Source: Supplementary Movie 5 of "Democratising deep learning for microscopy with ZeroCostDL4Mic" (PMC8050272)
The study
The authors package deep-learning networks for microscopy into notebooks that run on free cloud computing, and try each network on example image data. One of them, YOLOv2, is an object-detection network that draws a bounding box around an object and gives it a class.

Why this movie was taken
It is the object-detection example. Live MDA-MB-231 human breast cancer cells, with no fluorescent label, migrate on matrices made by human fibroblasts. They were seeded, left to spread for 4 h, then filmed in bright field on an inverted wide-field microscope (20x, 0.5 NA) at 37 °C and 5% CO2, one image every 10 min. The annotators' shape classes were elongated, rounded, dividing and spread-out. The first frame is a single grey bright-field field with black side borders; any coloured boxes or labels later would be network output, though the text does not give their colour code. Many video frames are repeats, and the last is a dark blur without cell detail. No clock or scale bar is seen in the two frames checked, and total duration is not stated.

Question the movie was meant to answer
What shapes do the migrating cells take over time, and how does a trained network detect and classify them?

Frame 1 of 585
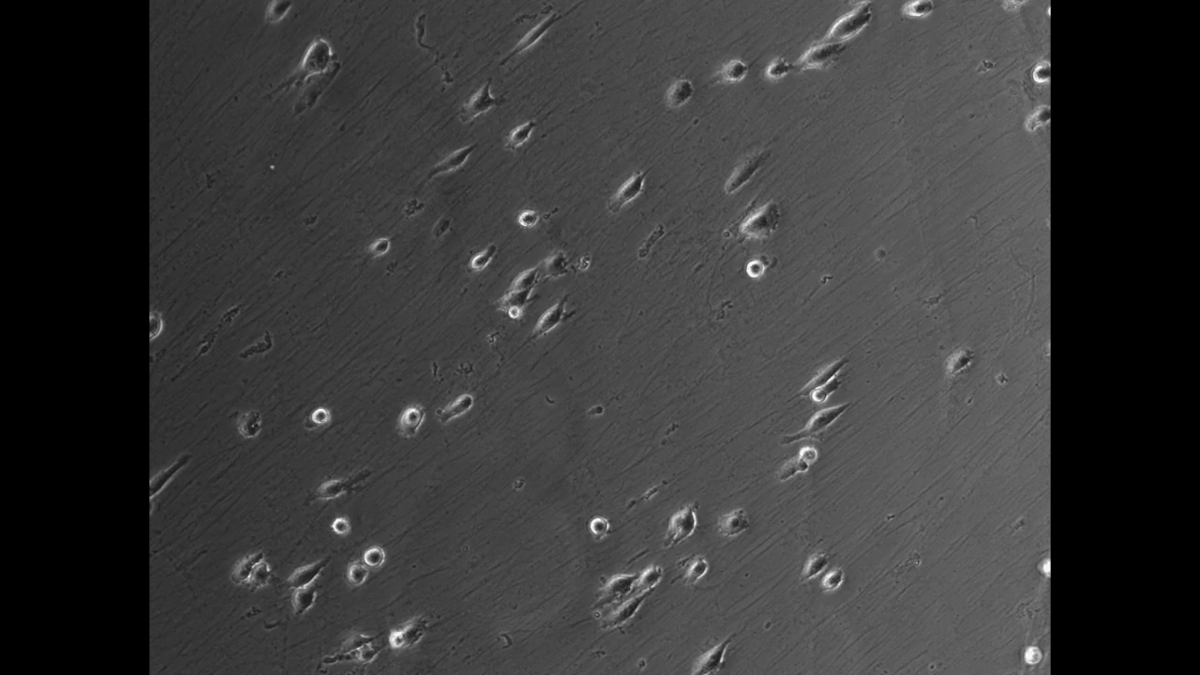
These breast cancer cells are settling onto a matrix laid down by fibroblasts, and many have already taken their long axis from it: spindle-shaped cells lie parallel to the fine, nearly unidirectional fibrils running through the whole field. In other work, such matrices are rich in fibronectin and collagen and are stripped of their fibroblasts before use. Cells grip the fibrils through integrins, actin polymerisation pushes protrusions along them, and actomyosin contraction pulls the rear forward, so an aligned matrix guides both shape and direction of travel. MDA-MB-231 cells are mesenchymal-like, with weak cell–cell adhesion, which fits the mostly scattered singles and small loose groups here.

After 4 h of spreading, the population is mixed. Tapered, elongated cells are probably well attached and polarised, and a few broader cells have irregular edges. Others are compact spheres whose thickness refracts light into a bright rim. One frame cannot tell whether a sphere is still unspread, has rounded for mitosis, or is dying; touching round pairs could be daughters or just neighbours.

Without a label, outline and refraction are all that a network can use to sort elongated, rounded, dividing and spread-out cells. No detection boxes are present yet, and migration can only be judged from later frames.

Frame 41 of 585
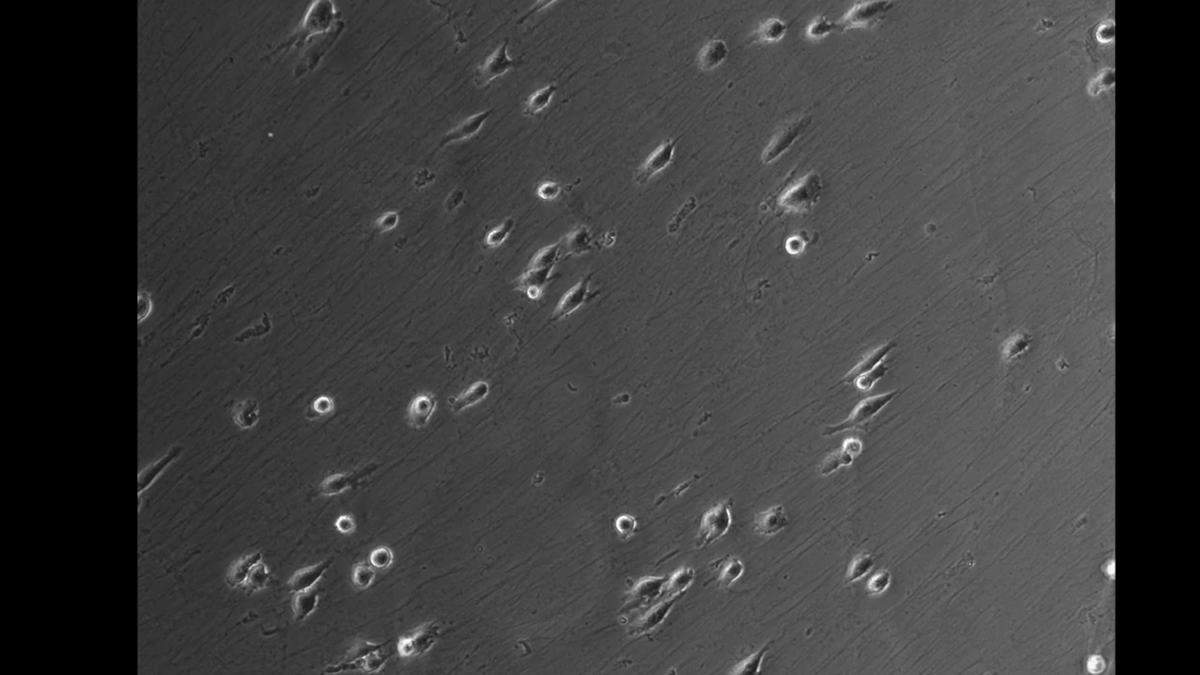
The cells have not visibly moved or changed shape. Spindle cells, spheres and touching pairs keep the same outlines and neighbours, and their apparent outward drift is shared by the matrix fibrils and cell debris, so it is enlargement of the picture rather than migration. Crawling cells would slide relative to the fibrils beneath them, each at its own speed.

This is probably still the same recorded time point. MDA-MB-231 cells usually extend and retract protrusions within tens of minutes, so such exact preservation across the whole population would be surprising if several 10-min intervals had passed. The persistence of the round cells therefore says nothing about whether they are unspread, mitotic or dying, and the unchanged spindles do not show that these cells are stationary.

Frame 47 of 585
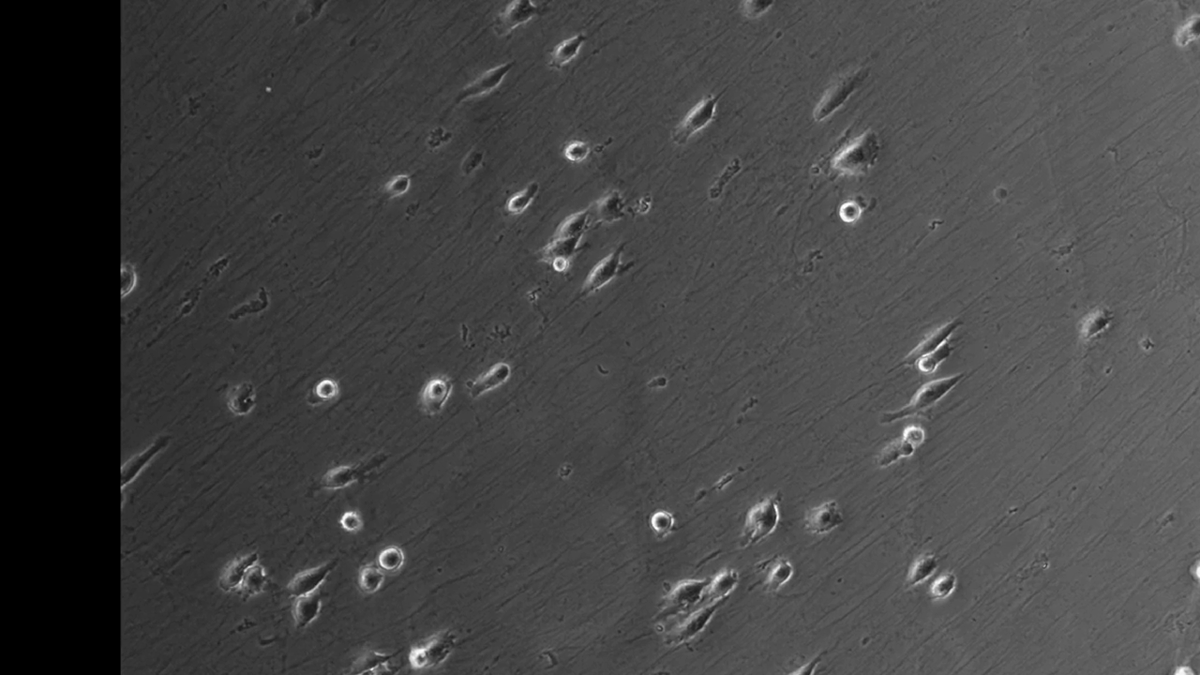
The cells still show no migration or shape change. Every spindle, sphere and touching pair keeps its outline and its place relative to the fibrils and debris while the view continues to enlarge, so cells lost at the upper edge have been cropped out rather than crawled away.

The most telling cell is a spindle in the right-hand cluster, lying between two bright round cells. It has one pointed end and a thin, slightly bent process at the other, both roughly along the fibrils. If it is migrating, one of these is probably a protrusion held by new integrin adhesions and the other a tail awaiting retraction, but a still shape cannot say which end leads. Neither process has lengthened or shortened, and the rounded neighbours have neither flattened nor divided, which strengthens the view that this is one recorded time point held on screen, not a pause in the cells' behaviour.

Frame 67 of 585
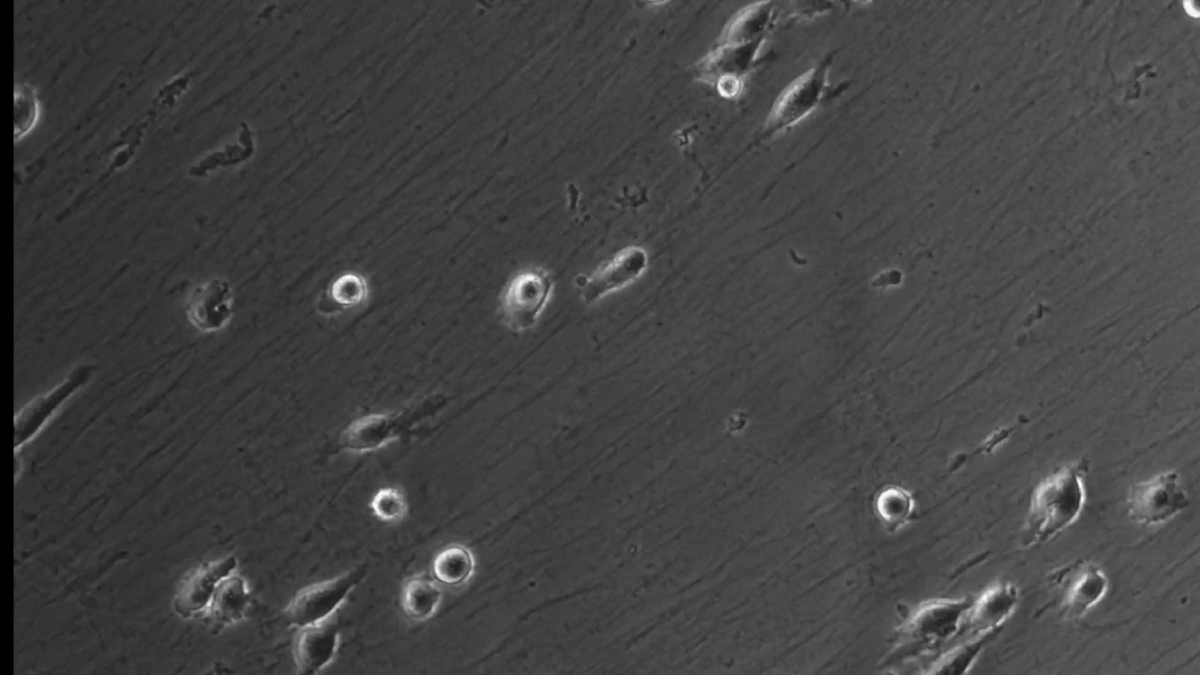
The cells have still not moved or changed shape relative to the fibrils as the view enlarges, so this remains one recorded moment, but the closer view shows that "round" covers several states.

One sphere beside the granular cell at the left has a thin, dark lobe on one side, and another, next to a short elongated cell, has a bright dome within a broader, flatter body. These look only partly rounded, which corrects my earlier grouping of such cells as simple compact spheres. They may be spreading as actin pushes a thin lamella over the matrix, or withdrawing that edge before mitosis or during detachment; a round cell overlying a flat one is also possible.

In the touching pair at the lower left, one cell is brighter and rounder than its partner. Newly separated daughters usually look more alike, so these are perhaps neighbours at different stages of spreading, though daughters can also spread unevenly.

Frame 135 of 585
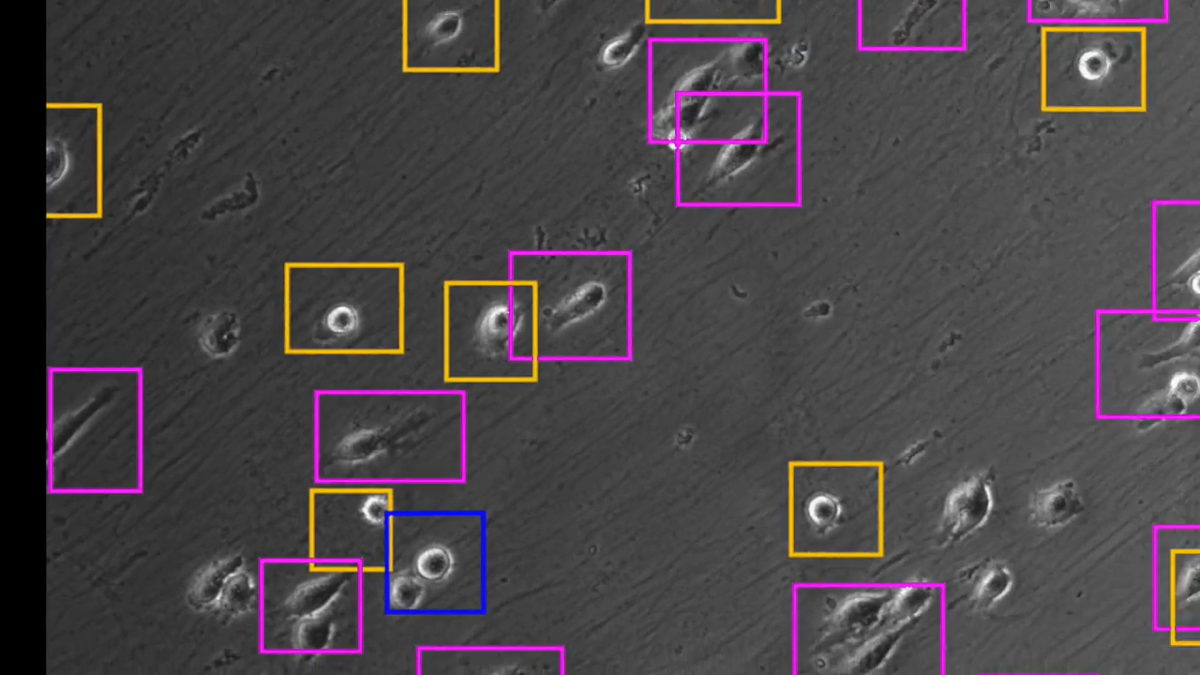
The cells still hold their places and outlines on the fibrils. Once the change of magnification is allowed for, the domed cell's bright cap and its lobed neighbour's flat skirt are the same as before, so no protrusion has formed or withdrawn and this is still one recorded moment. The two cells are partly spread, but nothing yet says whether they are flattening or rounding.

The network's boxes now appear, with class meanings I infer from the contents. One class probably means elongated: it includes the central cell whose thin, dark, ragged process lies along the fibrils, either a leading protrusion or an unretracted tail. Another, probably rounded, includes the spheres and both partly spread cells, merging states that may differ in adhesion. A third, probably dividing, marks only the unequal touching round pair. That label does not prove division; neither cleavage nor separation was seen.

The granular cell and several broader cells remain unboxed, so the network has not captured every shape.

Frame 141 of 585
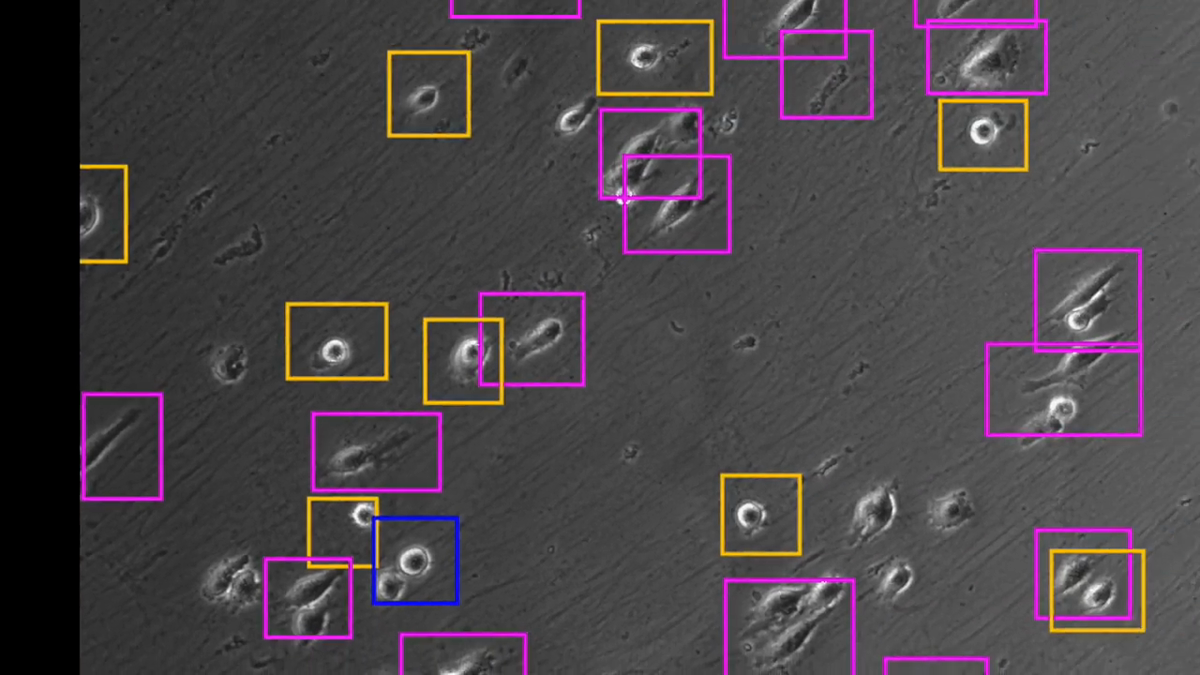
The cells hold their shapes and places on the fibrils while the view widens, so there is no sign of migration, spreading or division here, and this is still one recorded time point.

The wider view brings back the right-hand cluster, where spindle cells and round cell bodies lie in close contact. One bright rounded end seems to continue into a narrow body along the fibrils, so it may belong to a polarised, teardrop-shaped cell rather than a separate sphere; an overlying round cell would look similar. The spindle below keeps its thin, bent process.

The probable elongated class groups this spindle with a round cell and a flatter neighbour, so boxes cannot be counted as cells. It also takes in a faint granular streak that may be debris. In the lower right pair, an irregular cell and a rounder one share two overlapping boxes of different classes, which need not mean either is changing state.

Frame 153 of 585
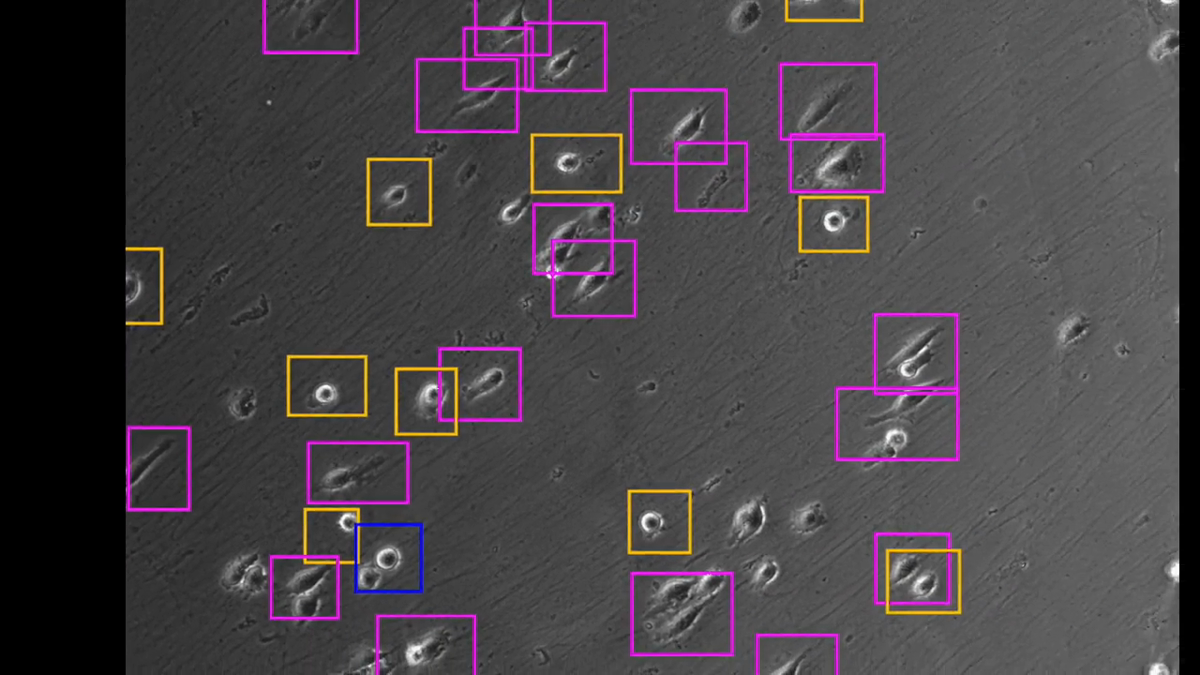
The cells hold their shapes and positions on the fibrils while the view widens, so this is probably still one recorded moment, with no visible migration, spreading or division.

The larger area strengthens the case for contact guidance. Newly included spindles near the upper edge share the fibril direction, as expected if integrin adhesions and protrusions form most readily along the matrix. Fibrils also run through the nearly empty area beyond the right-hand cluster, so the scarcity of cells there probably reflects uneven seeding or attachment rather than missing matrix. Round cells lie on the same fibrils as spindles, so each cell's attachment or cell-cycle state must also matter.

The lone cell in that area is short, granular and only loosely aligned, perhaps incompletely spread or unhealthy. It has no box, and neither do the bright cells at the right margin. At the lower edge, a cell with a bright, compact body is classed as probably elongated, apparently because a flatter body extends from it.

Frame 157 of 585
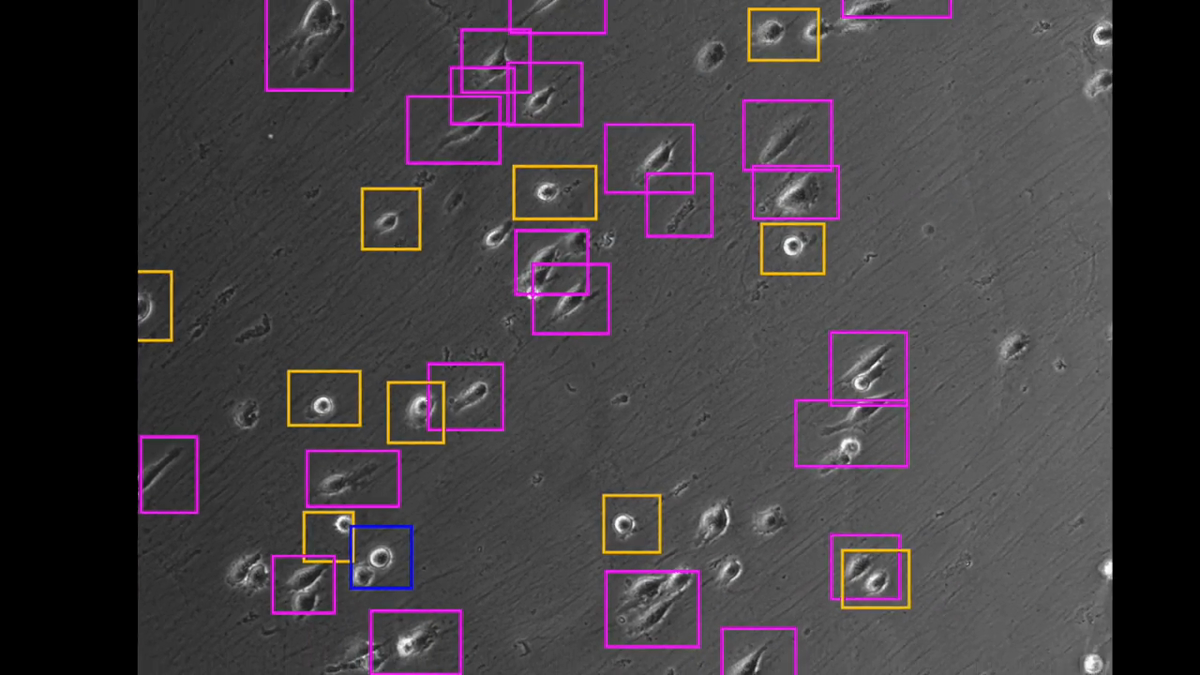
The cells again hold their shapes and places on the fibrils while the view widens, so no migration, spreading or division is visible, and this is still probably one recorded moment.

Newly included cells show that a round body and an elongated shape can occur together. Near the upper right, one cell's bright, rounded body appears to continue into a thin process, much like the keyhole-shaped cell in the right-hand cluster, whose bright end still narrows into a body along the fibrils. Such cells may be polarised, with the nucleus and most cytoplasm in a thick region and a flatter, actin-rich protrusion or retracting tail extending from it; a sphere touching a spindle could look the same.

The probable rounded class encloses the upper-right cell's bright end together with a rounder neighbour, whereas the keyhole cell is classed with elongated cells. Similar morphologies can therefore fall under different labels, without any change in cell behaviour.

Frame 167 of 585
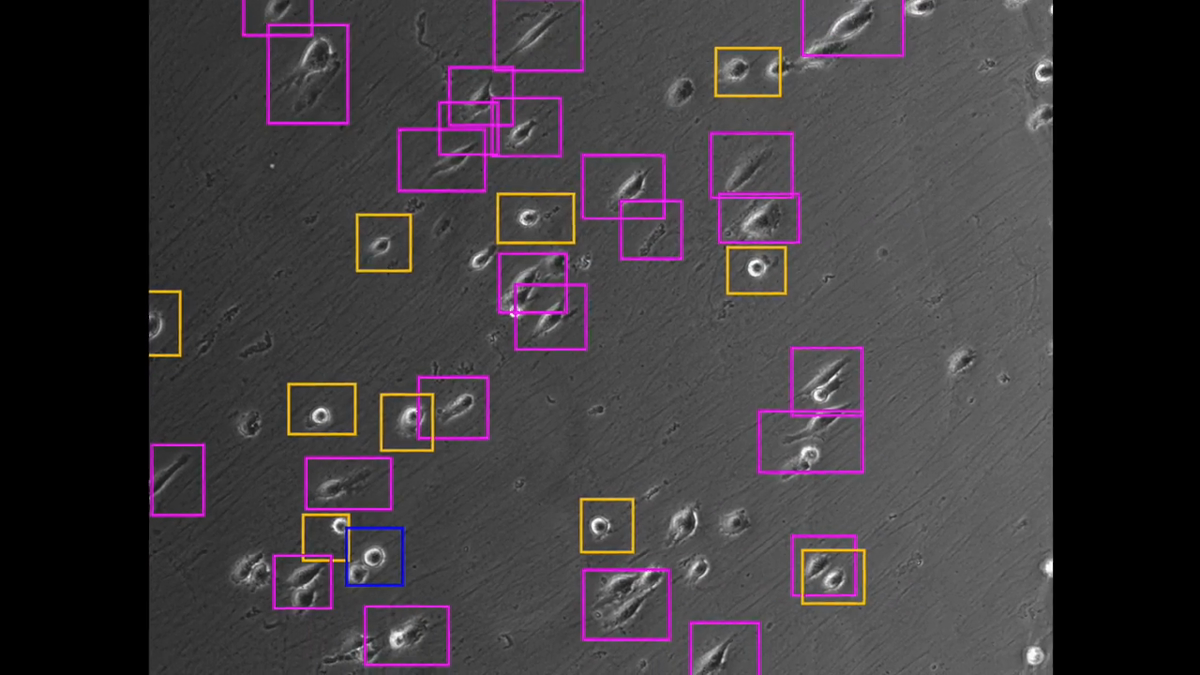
The cells still hold their shapes and places on the fibrils as the view widens, so this is probably the same recorded moment, with no visible migration, spreading or division.

The wider view does change one reading. At the upper right, a long cell with a thick, bright body is now mostly in view, and its narrow end reaches down along the fibrils toward the bright round cell. The thin process I assigned to that round cell may therefore belong to this spindle, as a retracting tail or a leading protrusion, with the two cells merely touching. This makes it a weaker example of a round body and a process in one cell.

Another slender spindle, now more fully visible at the upper edge, also lies along the fibrils, adding to the evidence for contact guidance. Both spindles carry the probable elongated label, but alignment alone cannot show which way either would crawl.

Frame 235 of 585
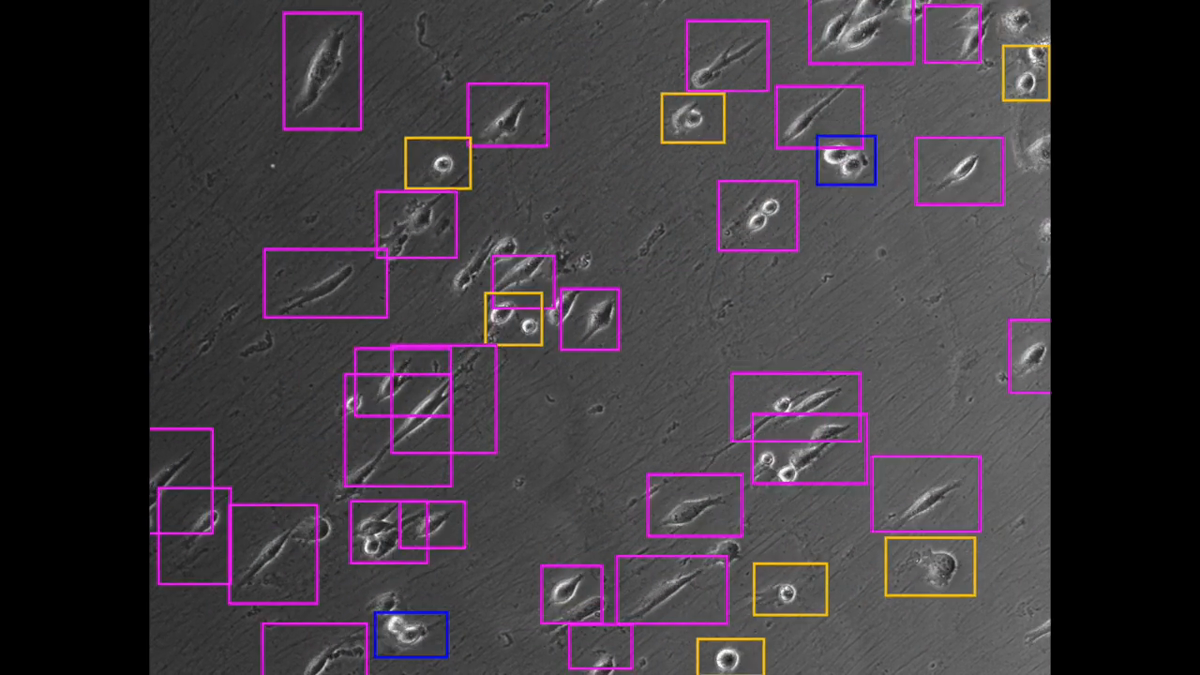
The cells are now clearly migrating, spreading and dividing: they change position and neighbours while debris and fibrils stay put. Many have shifted from compact to long, tapered shapes along the matrix, as in the left-hand group, where one spindle lengthens markedly. Integrin adhesion and actin-driven protrusion probably extend cells along the fibrils, while actomyosin shapes and retracts the rear.

In the lower left, a tapered cell rounds up, pinches into a dumbbell, parts into two equal spheres and is followed by flatter, elongated daughters: mitotic rounding and cytokinesis. On the right, a long-lasting sphere drifts by about two of its diameters, briefly draws out a point, becomes smooth again for a few recorded images and then splits into a matching pair. It was therefore probably poorly attached at first and mitotic only at the end. Above it, an elongated cell rounds up and then gives way to a pair, and a third sphere nearby also splits.

The network calls the first right-hand pair dividing, then rounded, then elongated as the daughters stretch, but leaves the lower-left pair unboxed. It also calls a broad, fan-edged cell at the lower right rounded, although its flat margin suggests spreading.

